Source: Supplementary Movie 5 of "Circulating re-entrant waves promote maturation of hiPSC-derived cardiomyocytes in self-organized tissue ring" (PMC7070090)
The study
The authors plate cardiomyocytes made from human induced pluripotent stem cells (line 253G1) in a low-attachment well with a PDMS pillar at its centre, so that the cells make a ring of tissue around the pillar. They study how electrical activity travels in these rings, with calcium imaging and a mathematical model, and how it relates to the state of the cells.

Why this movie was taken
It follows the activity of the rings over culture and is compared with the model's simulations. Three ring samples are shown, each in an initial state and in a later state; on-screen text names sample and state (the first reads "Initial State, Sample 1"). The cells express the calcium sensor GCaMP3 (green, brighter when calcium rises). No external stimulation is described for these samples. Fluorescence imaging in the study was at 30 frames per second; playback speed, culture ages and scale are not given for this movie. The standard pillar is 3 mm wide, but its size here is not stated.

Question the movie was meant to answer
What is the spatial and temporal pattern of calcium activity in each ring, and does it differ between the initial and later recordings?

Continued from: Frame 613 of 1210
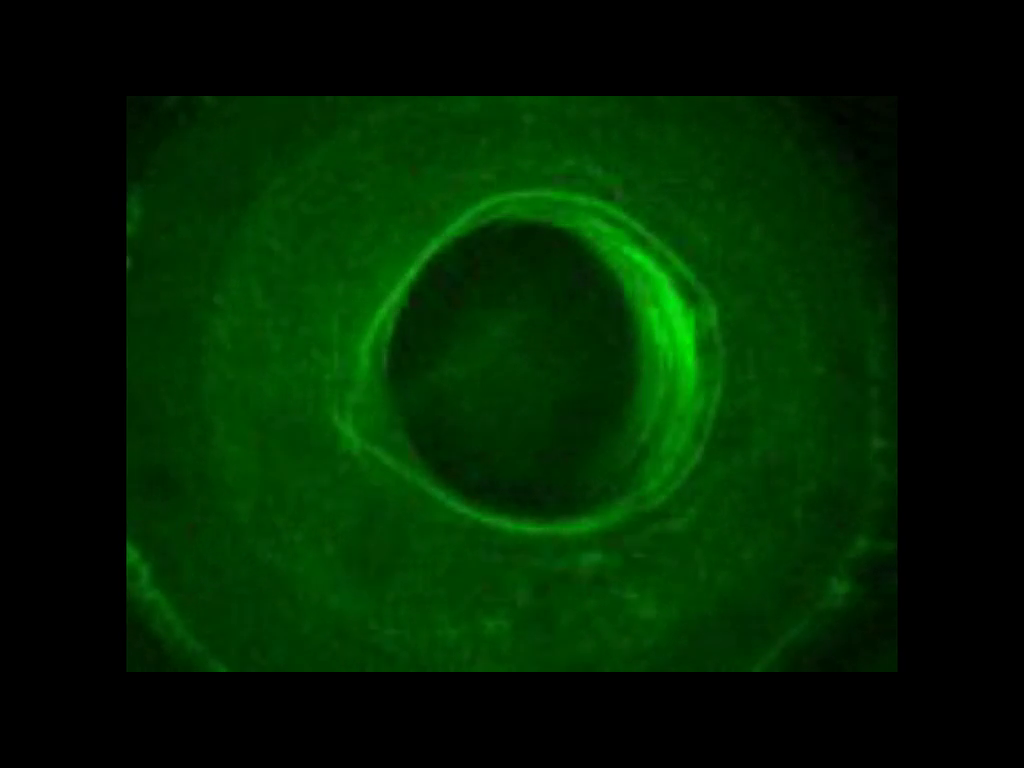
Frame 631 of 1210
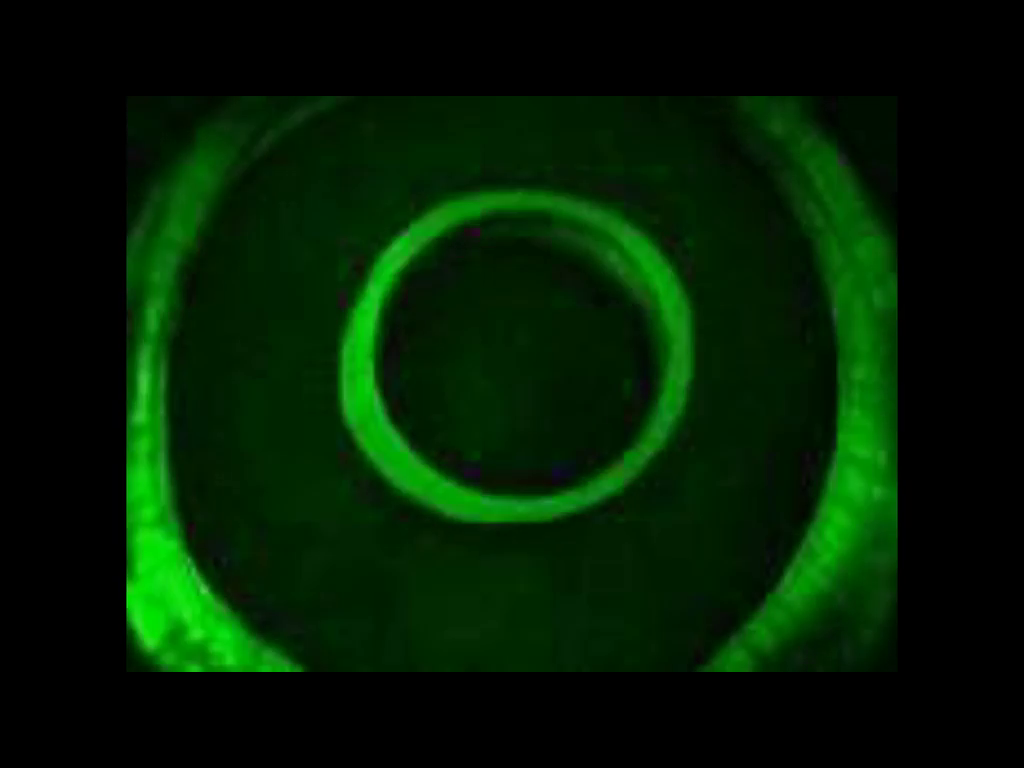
The cardiomyocytes appear in a new recording, probably Sample 2's later state, as a compact, smooth ring around the pillar. The loose strands, the taut lower-left corner and the broad outer sheet are gone. If this is the same well, the cells probably pulled themselves inward through their own tension, releasing or dragging in that adhesion, as I suggested for Sample 1.

A calcium wave is already moving when the ring appears. The ring, the outer band and the surroundings brighten together in a video fade-in, but relative to that the highest GCaMP3 signal shifts from the lower right to the left within three frames, while the opposite arc falls below average. The swing is about a fifth of the signal, several times deeper than in the initial sheet. The lower left also looks bright because the band is thickest there.

This remodelling could matter for conduction. Drawing the sheet into one narrow path leaves little room for several fronts or free wave tips, while a more even band should carry a single circuit reliably. The textured outer band shows no comparable change, so it is probably the well wall or scattered light rather than beating tissue.

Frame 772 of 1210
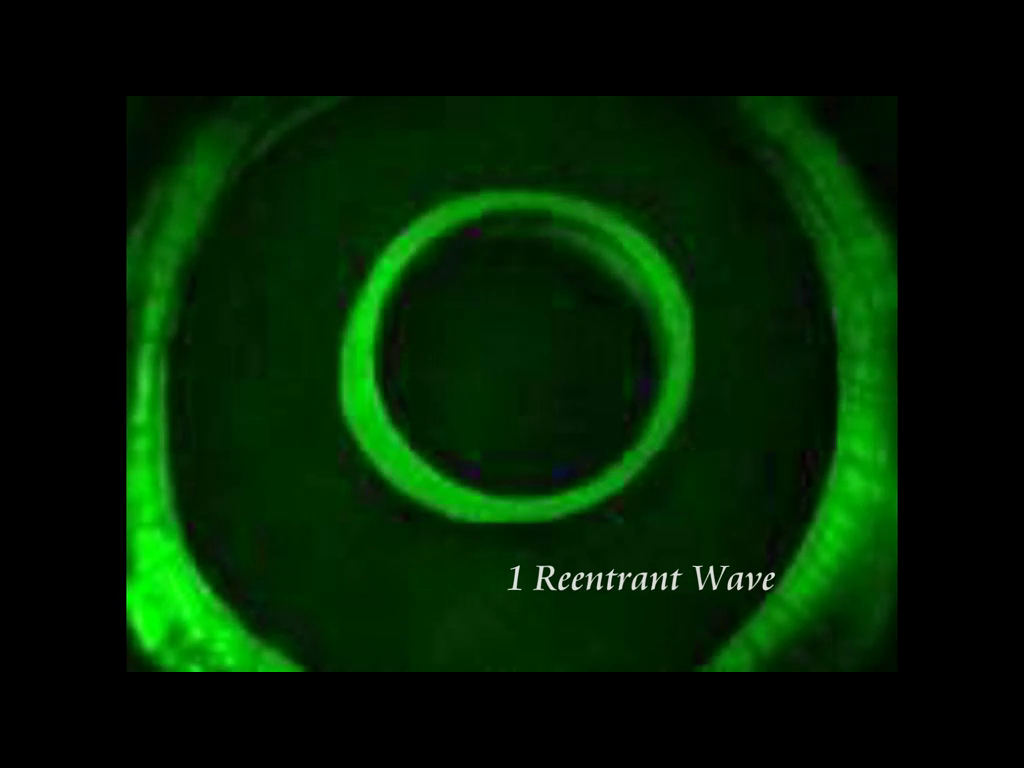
The ring sustains one re-entrant calcium wave. A single arc of high GCaMP3 signal travels clockwise, up the left flank, over the top, down the right flank and back along the bottom, completing a lap about every 10.8 frames, or 0.36 seconds if playback is real time. About 13 laps pass with little change of rate. While one side is bright the opposite side is dim, and the ring never falls to rest together, unlike Sample 1 after its beats. This agrees with the caption's count of one.

Each front re-excites cells just recovered from the previous pass, so no pacemaker is needed to maintain it. Around a 3 mm pillar the lap implies about 3 cm/s, slower than the roughly 5 cm/s of Sample 1's isolated beats. That is expected if each front runs into incompletely recovered tissue, and much faster than the fronts in this sample's initial sheet. The repetition rate has hardly changed, but three waves near the pillar have become one.

Calcium swings by only about 13 to 23%. In rat neonatal heart cells GCaMP3 takes about a fifth of a second to decay, so the sensor blurs what clearance happens between passes. How two waves were lost is not visible.

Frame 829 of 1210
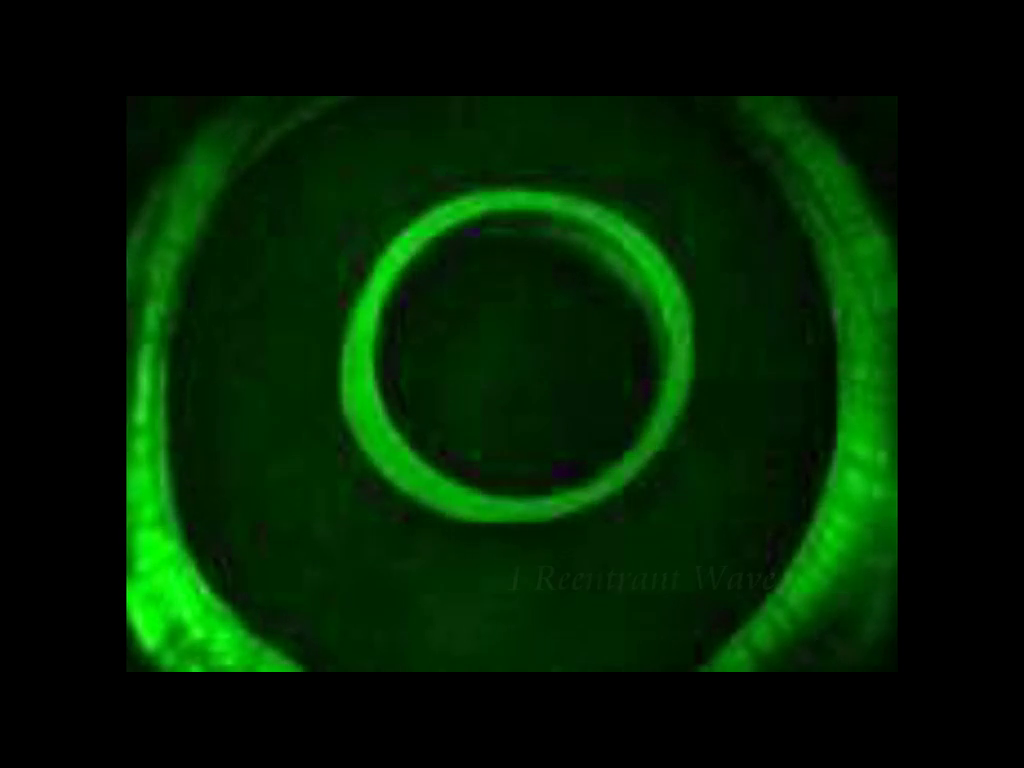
The re-entrant wave persists in this ring, without any common rest. The arc of high GCaMP3 signal keeps travelling clockwise for about five more laps at the same 10.8 frames each and ends at the upper left and top, leaving the lower right dim. As the high arc shifts while another recovers, a fixed difference in tissue thickness cannot explain it.

Moments about nine frames apart can make the arc seem to step backward, because the wave has then gone almost once around; followed through the frames between, it never reverses.

Such regularity suggests a stable balance: each cell has nearly the same time to recover on every lap, so conduction speed and refractoriness settle to matching values. In a model of such rings, steady circulation depends on how action potential duration and conduction speed recover between passes [PMC7031392]. SERCA and the exchanger probably clear only part of the calcium before the next pass, and slow GCaMP3 unbinding blurs the rest.

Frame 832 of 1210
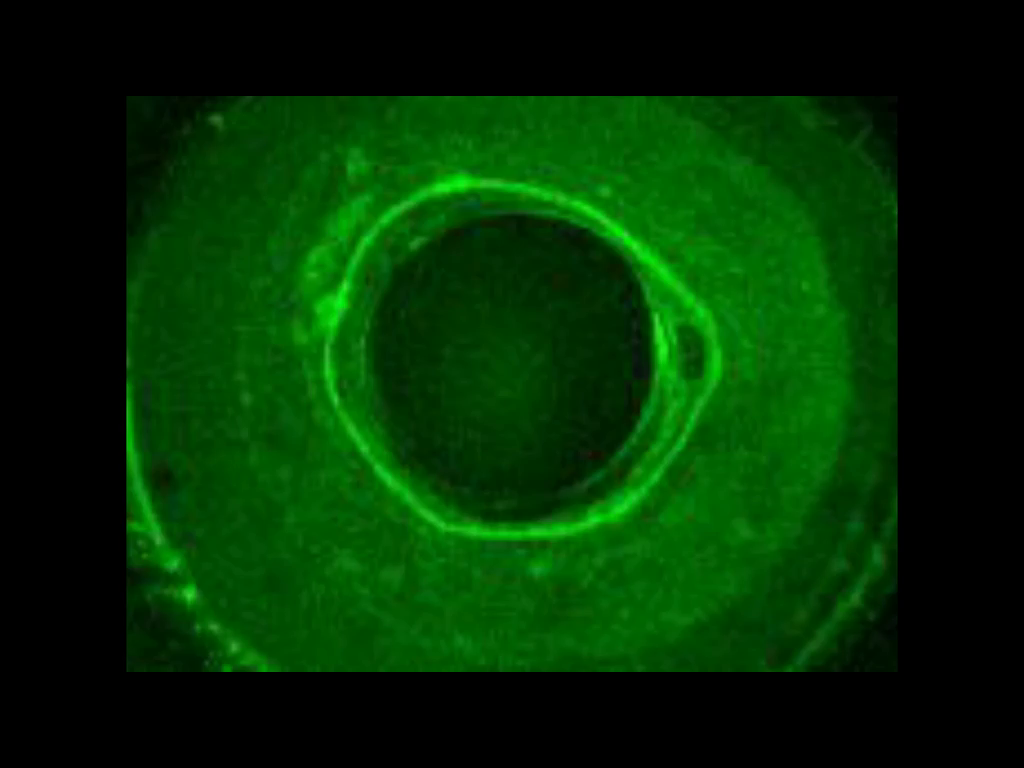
The cardiomyocytes belong to a new recording, probably Sample 3's initial state, so the circulating wave did not stop; the movie simply cut away from it.

This tissue looks only partly compacted. A thin, dense cable encircles the pillar with a fainter layer inside it, and clumps cling to its upper-left side. Its straight runs meet at a blunt corner on the right, around a dark gap. The cells are probably pulling the cable taut through actomyosin tension against a remaining attachment there. The granular layer farther out is probably a broad sheet of the same cells, since faint bands of higher and lower GCaMP3 signal cross it, as a wave train would, although one moment cannot show motion.

The cable's brightness probably reflects packed cells.

The gap splits the tissue into two branches, where fronts could be delayed or blocked. With so broad a sheet, a wave could circle the pillar or curl around its own tip in the sheet.

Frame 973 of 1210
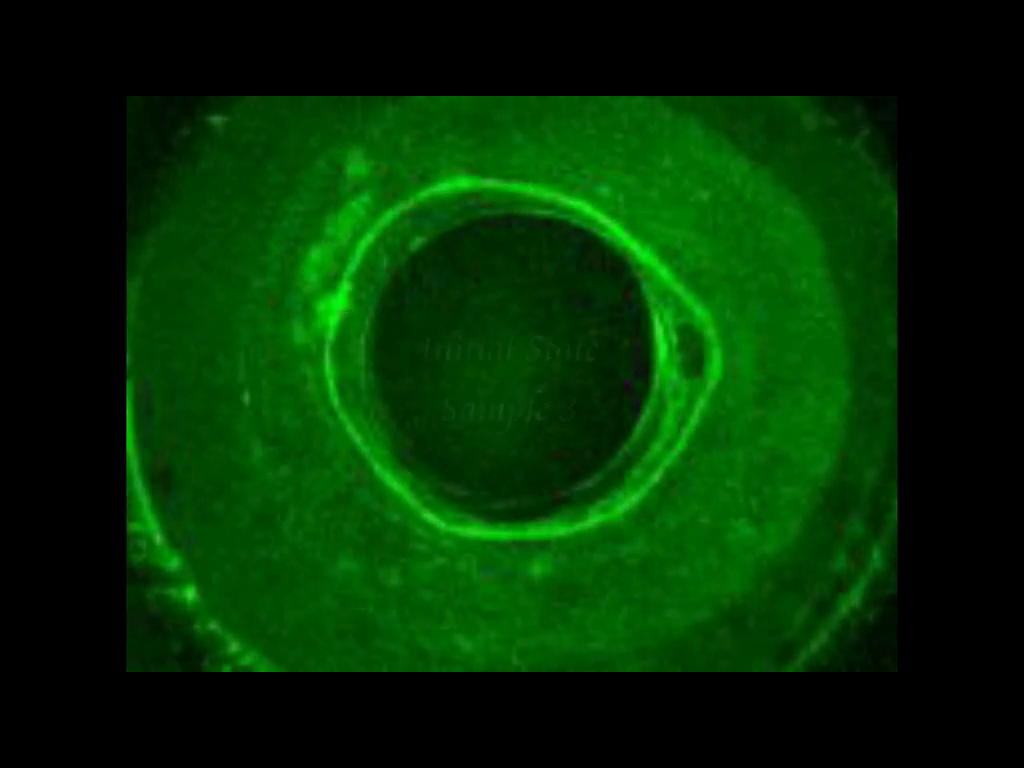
The Sample 3 tissue, now confirmed by its caption as the initial state, is crossed continuously by calcium waves. GCaMP3 signal swings by about 6 to 8% every 10.4 frames, nearly three times a second if playback is real time, across the cable and the whole sheet outside it but not in the pillar or beyond the tissue. The cable's steady brightness reflects packed cells or more sensor.

Fronts emerge in the lower sheet, beside wavebreaks below the pillar. One train climbs the right flank and crosses the top counterclockwise; a shorter one climbs the left, and the two meet at the upper left. Farther from the pillar the balance of rotation is two wavelengths per circuit, counterclockwise, and the pattern holds its place for the whole interval. Stationary wave tips and this rate fit re-entry better than a pacemaker.

Fronts pass the blunt corner without an obvious delay in the sheet around it, so no block shows there. If the pillar is 3 mm wide, they move at about 0.8 cm/s. The gap and corner keep their shape, so any twitch is small.

All three initial sheets therefore fire at nearly the same rapid rate, in different wave arrangements.

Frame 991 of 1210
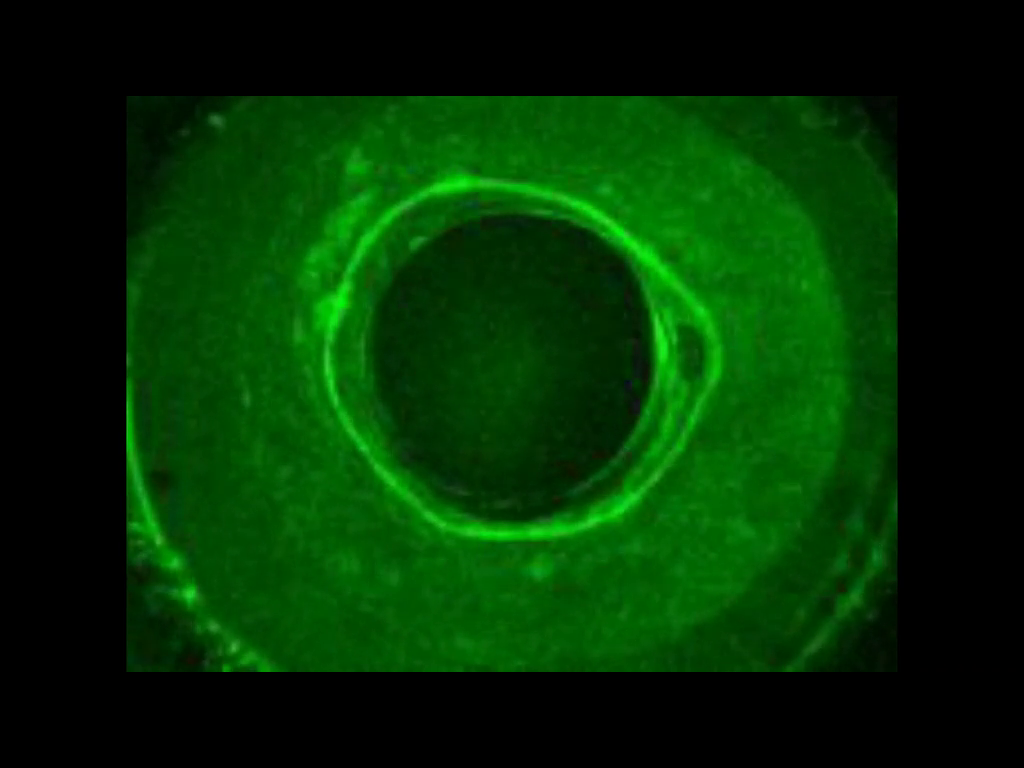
The Sample 3 sheet keeps firing: the same wave train advances by nearly two more cycles in these 18 frames. Fronts still climb from the lower sheet, the longer train going counterclockwise over the right flank and top, and GCaMP3 signal rises and falls by only a few percent as each passes, which is why the cable looks level at a glance. The gap and blunt corner keep their shape, so the cells are holding steady tension without an obvious twitch.

The title has now faded and the rhythm continues without a pause. At 10.4 frames per cycle, about 0.35 seconds if real time, it is some twelve times faster than Sample 1's later beats, so the cells are being re-excited soon after they recover. Fronts go on crossing the sheet around the branched corner, so that shape neither stops them nor visibly holds them up.

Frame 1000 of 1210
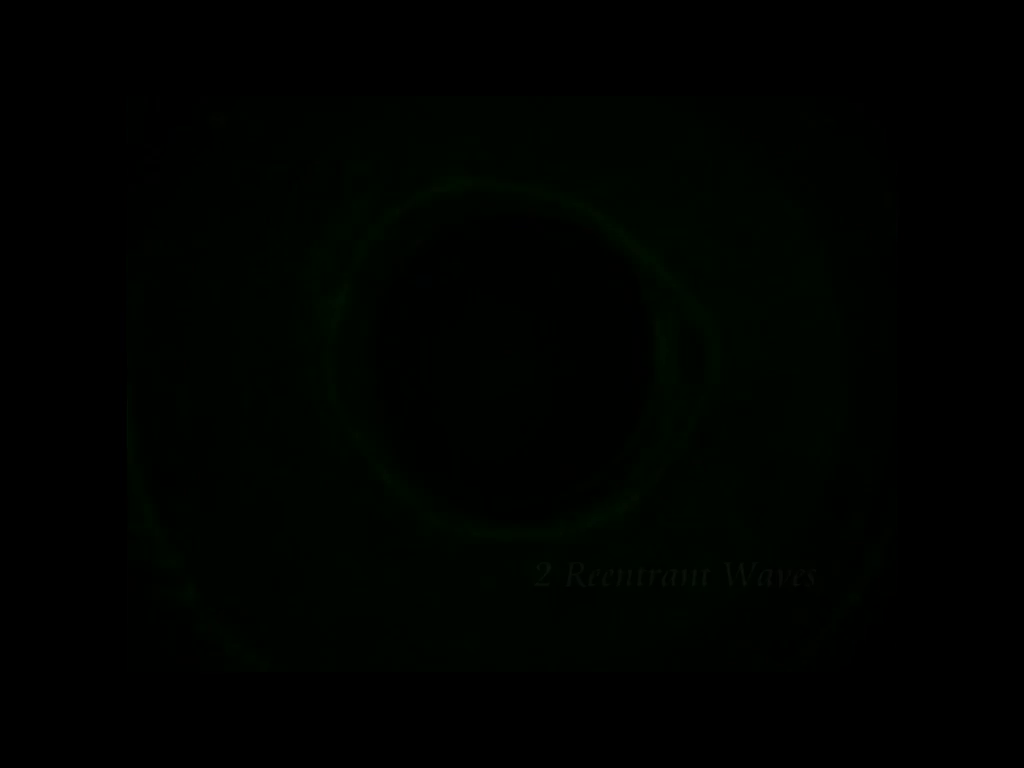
The Sample 3 recording fades out with its waves still running. GCaMP3 signal falls in the cable, the cell-free pillar and the surroundings by the same fraction, so a video fade explains the dimming rather than cells clearing calcium. Allowing for that, the shallow bands keep advancing for as long as the tissue can be read. The cable, blunt corner and gap keep their shape.

A caption announcing two re-entrant waves emerges in near-darkness over this same tissue, so it probably belongs to the recording about to follow.

Two stable waves in one ring would have to travel the same way, since opposing fronts annihilate. Each would need recovered tissue ahead within roughly half the circumference, which requires a short wavelength: slow conduction, brief refractoriness, or both. The slow fronts of this initial sheet show that such short wavelengths are possible in these cells. The caption is the authors' count, still to be tested.

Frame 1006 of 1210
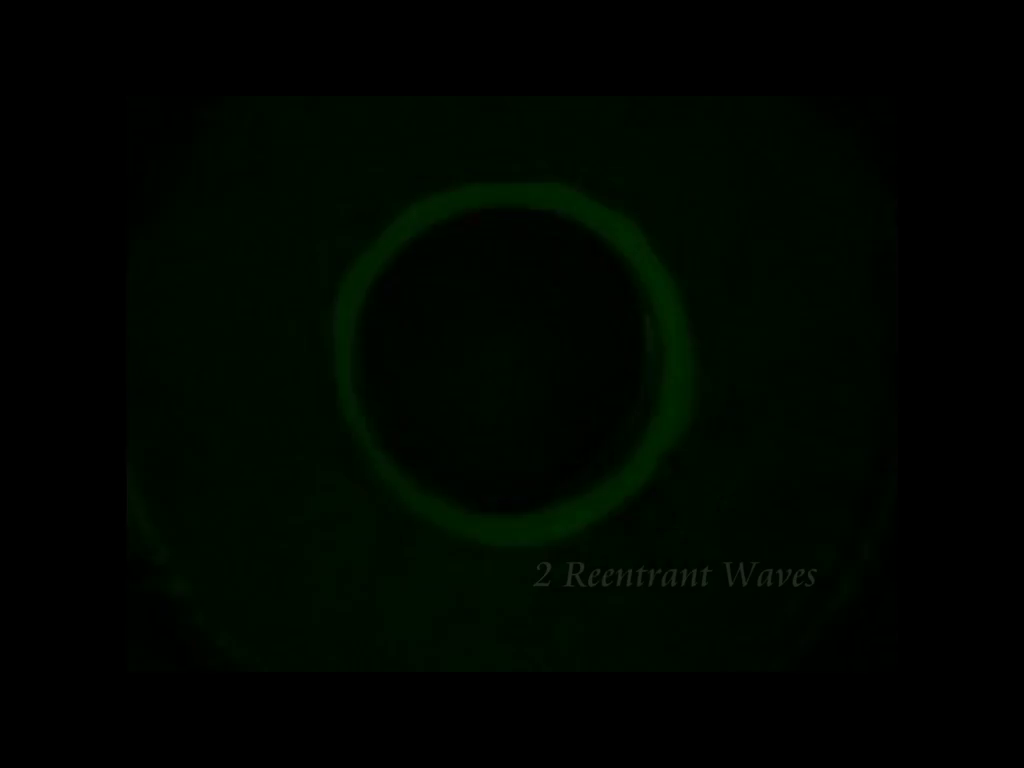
The Sample 3 cardiomyocytes now form a smooth, compact ring around the pillar, presumably the later state. If this is the same well, as the similar well margin suggests, the cells probably released or pulled in the blunt corner and merged both branches and the outer sheet into one band, leaving only a faint thin streak just inside the right flank. All three samples thus appear to compact similarly.

Removing the sheet leaves one main path around the pillar, so re-entry here need not depend on a wave tip in the sheet, though the earlier pattern could still have seeded it.

The right flank holds more tissue and outshines the thinner left. Relative to that fixed difference, GCaMP3 signal is raised at two places on opposite sides, the top and the bottom, with lower arcs between them. Two circulating fronts should look like this, but one dim moment cannot show them moving.

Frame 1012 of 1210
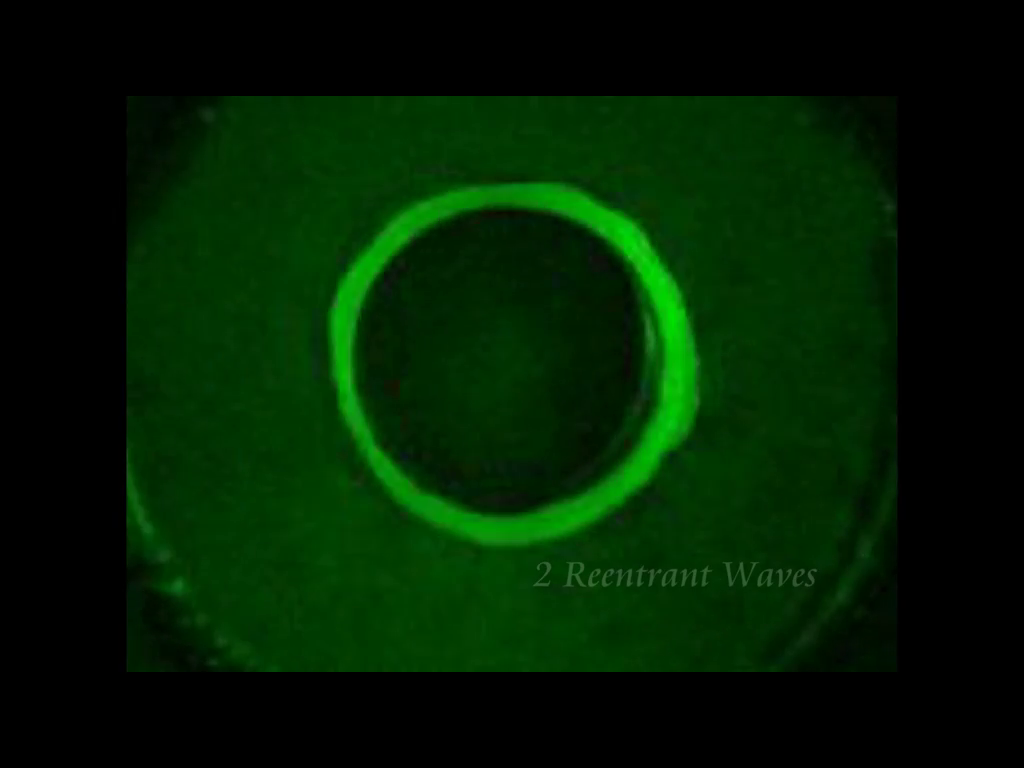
The Sample 3 ring is already carrying two calcium waves. The video fade-in accounts for most of the brightening, since pillar and surroundings rise by the same fraction. Relative to it, two opposite arcs of raised GCaMP3 signal move counterclockwise together: one from the bottom up the right flank to the upper right, the other from the top down to the lower left, each covering about a quarter of the ring or slightly more. The spread along the thick right flank is therefore an advancing front and not only tissue emerging from the fade. The band keeps its outline, so contraction is not evident.

Two waves are harder to see than one. Each cell fires twice per lap, leaving half the lap for SERCA and the exchanger to clear calcium. Overlapping transients, blurred by slow GCaMP3 unbinding, keep the whole ring bright, so the moving arcs differ from their surroundings by only several percent.

